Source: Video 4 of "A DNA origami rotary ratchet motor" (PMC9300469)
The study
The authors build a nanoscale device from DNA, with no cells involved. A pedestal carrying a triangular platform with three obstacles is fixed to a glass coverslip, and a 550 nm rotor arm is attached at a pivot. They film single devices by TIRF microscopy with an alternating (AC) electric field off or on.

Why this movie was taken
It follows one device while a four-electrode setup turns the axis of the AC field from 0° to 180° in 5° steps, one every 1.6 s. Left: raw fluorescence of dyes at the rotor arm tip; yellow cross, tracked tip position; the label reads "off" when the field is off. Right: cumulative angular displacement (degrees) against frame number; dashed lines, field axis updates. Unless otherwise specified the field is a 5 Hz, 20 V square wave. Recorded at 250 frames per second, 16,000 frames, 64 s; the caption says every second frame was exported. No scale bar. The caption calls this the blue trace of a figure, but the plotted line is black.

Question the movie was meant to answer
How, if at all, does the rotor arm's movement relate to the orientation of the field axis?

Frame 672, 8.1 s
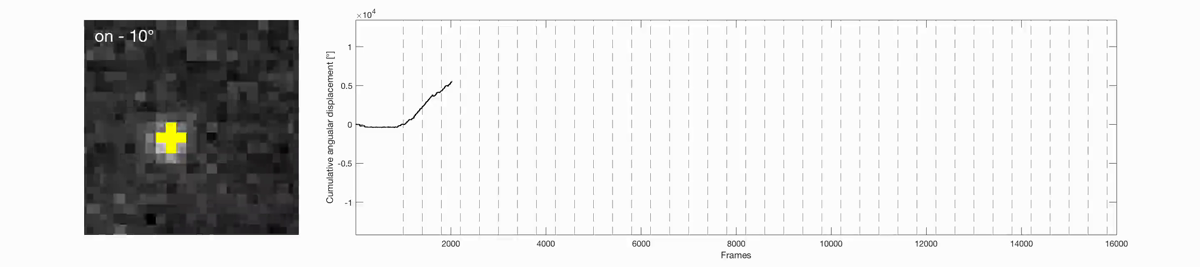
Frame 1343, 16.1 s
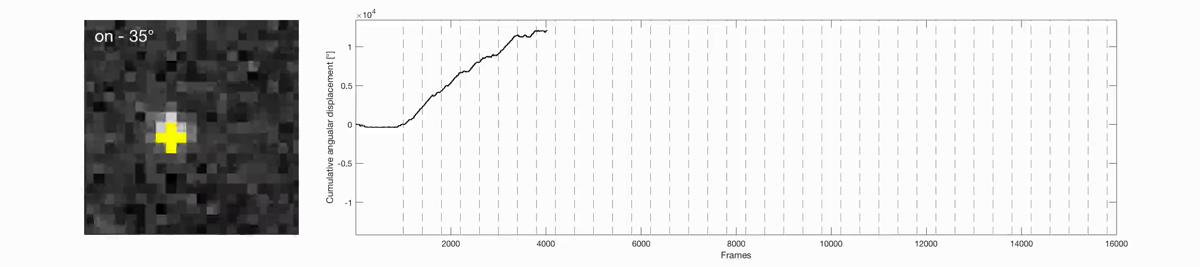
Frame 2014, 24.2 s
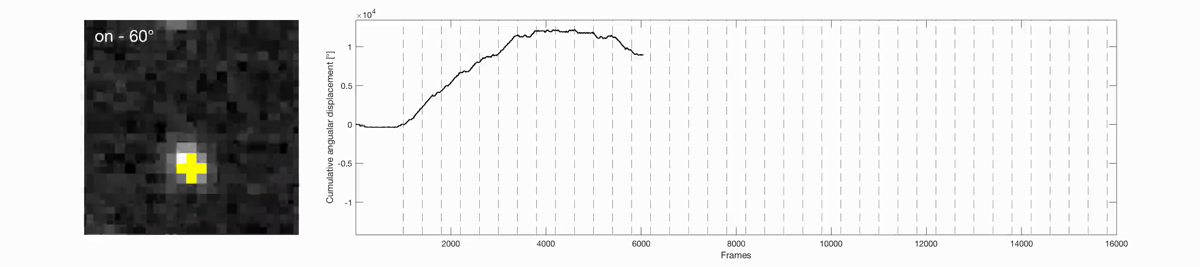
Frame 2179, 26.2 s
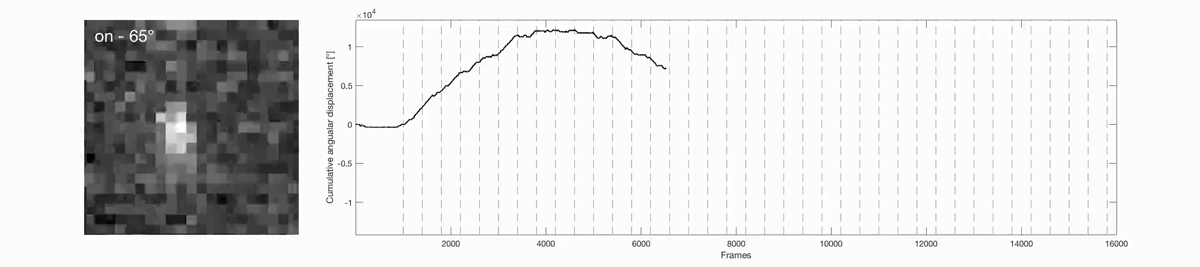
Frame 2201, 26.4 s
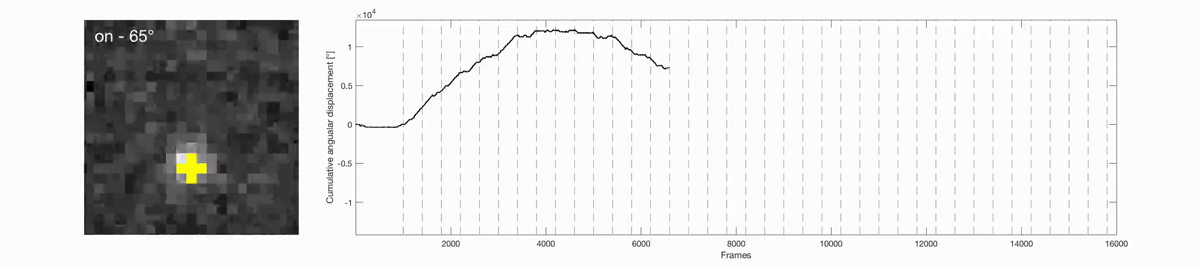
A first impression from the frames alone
The direction pattern lacks the threefold symmetry of the designed three-obstacle platform. The device reverses only twice while the axis turns through 180°: once in the 30-50° range and once in the 125-145° range. An AC axis is unchanged by a 180° turn. A perfectly threefold landscape is unchanged by 120° turns. Together these would make net speed repeat every 60°, and the 5° steps are fine enough to show that. The trace instead shows one broad backward lobe about 70° wide between two forward lobes, so a twofold component dominates. This fits the tip favouring two roughly opposite sectors rather than three. Probably unequal obstacles, platform tilt, surface attachment or arm-platform contact breaks the threefold symmetry and gives the motor its steering. The reversals are seen; the symmetry argument follows from general principles; the cause is a guess.

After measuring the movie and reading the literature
Motor's steering is twofold, not threefold
As the field axis turns through 180°, this DNA motor reverses only twice, about 90° apart, where a perfectly threefold device would have to repeat its behaviour every 60°; the source paper already shows that such motors have two dominant resting positions, and a later study of similar rotors reports the same steering.

The decisive check, a long field-off record of this device, is not available here: only 36 field-off frames were sampled. Nor can the movies say why the symmetry is broken.

This movie follows one DNA origami motor while the axis of an alternating field turns through 180°. Its platform was designed with three obstacles. If the arm felt a truly threefold landscape, speed would have to repeat every 60° of axis. It does not. In the digitised trace, one cycle per 180° carries 90% of the speed variation (1281°/s); the 60° term is 153°/s, within noise. Reversals fall near 41° and 131°, so the backward lobe is about 90° wide, not 70°. Video 3 agrees (87% against 2%), though its 60° term is borderline (p=0.047). By eye, 12 of 12 author-chosen traces in Extended Data Fig. 9 have one main peak and one trough.

With the field on, the arm tip favours two roughly opposite sectors in 2 of 2 sweep movies (twofold moment 0.32 and 0.30; null about 0.08), with weaker higher-order terms that fit further, shallower stops. Video 1's field-off sample went the other way: its fourfold term was largest.

Simulation supports the logic but not the detail. Threefold-symmetric wells gave a 60° period and six reversals; two opposite wells gave a 180° period and two. Six wells with two deeper ones gave a mixture, far slower than the real motor, at the depths I chose. An electrode phase lag should set all motors to one phase; reversal axes in 14 devices spread from 17° to 162° (p=0.24 for clustering), a weak test. If Fig. 3c's arrows match the camera, tip dwell predicts the reversal axis to 8.5° and 16.5°, which is suggestive only.

The source paper plots this trace, reports sinusoidal speed for most motors, titles Extended Data Fig. 7 'six minima (two dominant)' and explains the motor with two minima. The nearest other paper, PMC11066961, finds two inadvertent minima and a sin 2α speed in rotors without designed obstacles, and blames slight base-plate bending. Only the explicit symmetry comparison was not found, and three relevant papers could not be or were not opened.

So the observation and the symmetry argument hold for the displayed devices. The proposed causes (obstacles, tilt, attachment, contact) are untested, and platforms with none, one, two or three obstacles would be needed. The main content is already known.

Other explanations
1. Phase lag between electrode pairs gives an elliptical field that turns all motors with period 180°. It predicts one shared phase. Reversal axes of 14 devices run from 17° to 162°: R=0.32, p=0.24 (12 eye-read, author-selected). About 7% as main cause; the test has little power, and a small contribution is not excluded.
2. One dominant well instead of two. The main movie's field-off frames were mostly one sector (first-order 0.56, n=36), but the field-on first-order moment is only 0.10 against twofold 0.32. A one-well model was not simulated. About 8%.
3. Threefold landscape with field strength varying with axis. Strength should scale a 60°-periodic speed, not remove four of six sign changes, and cannot produce each device's own dwell axis (inference; not simulated, field strength not measured). About 3%.
4. A dominant 60° period hidden by noise or 1.6 s steps. It would be detected above about 175-180°/s; measured 153 and 183°/s beside 1281 and 1145°/s. About 1%; a weak 60° part remains possible.
5. Tracking or plotting artefact. The trace matches the blue line of Fig. 3c; the rotation-sign check is weak. About 1%.

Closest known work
Nearest: PMC11066961 (Nano Lett 2024, passages opened). Rotors without designed obstacles, non-rotating switched field; two minima about 180° apart arise 'inadvertently', attributed mainly to slight base-plate bending; speed follows sin 2α. Same: twofold steering from an undesigned landscape. Differs: flat plate without obstacles, and a fixed field sampled over randomly oriented devices in place of an axis sweep on one device. Source PMC9300469 (opened): sinusoidal speed and two dominant wells. What is left as new is only the explicit symmetry comparison (180° against the required 60°) for the three-obstacle device. Not opened: PMC9808541 (Buchl 2022, rotor energy landscapes; not in the open collection), and Tutu and Hoshino 2011 and Tutu and Nagata 2013 (two- and three-tooth rotary ratchets), seen only in the reference list; these could already contain the symmetry argument.

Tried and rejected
Shared electrode phase lag as main cause (device phases spread, though weakly tested). Pixel-grid bias as source of the twofold dwell (null about 0.08). A dominant 60° period. Field-off frames alone (36 in this movie, too few; Video 1's 138 were led by the fourfold moment). Automatic digitising of Extended Data Fig. 9 (image file not in the sandbox), so it was read by eye. Dwell-axis prediction of reversal axes as proof: kept only as suggestive. Six unequal wells as a quantitative fit: my one choice of depths did not reproduce the nearly pure 180° period.

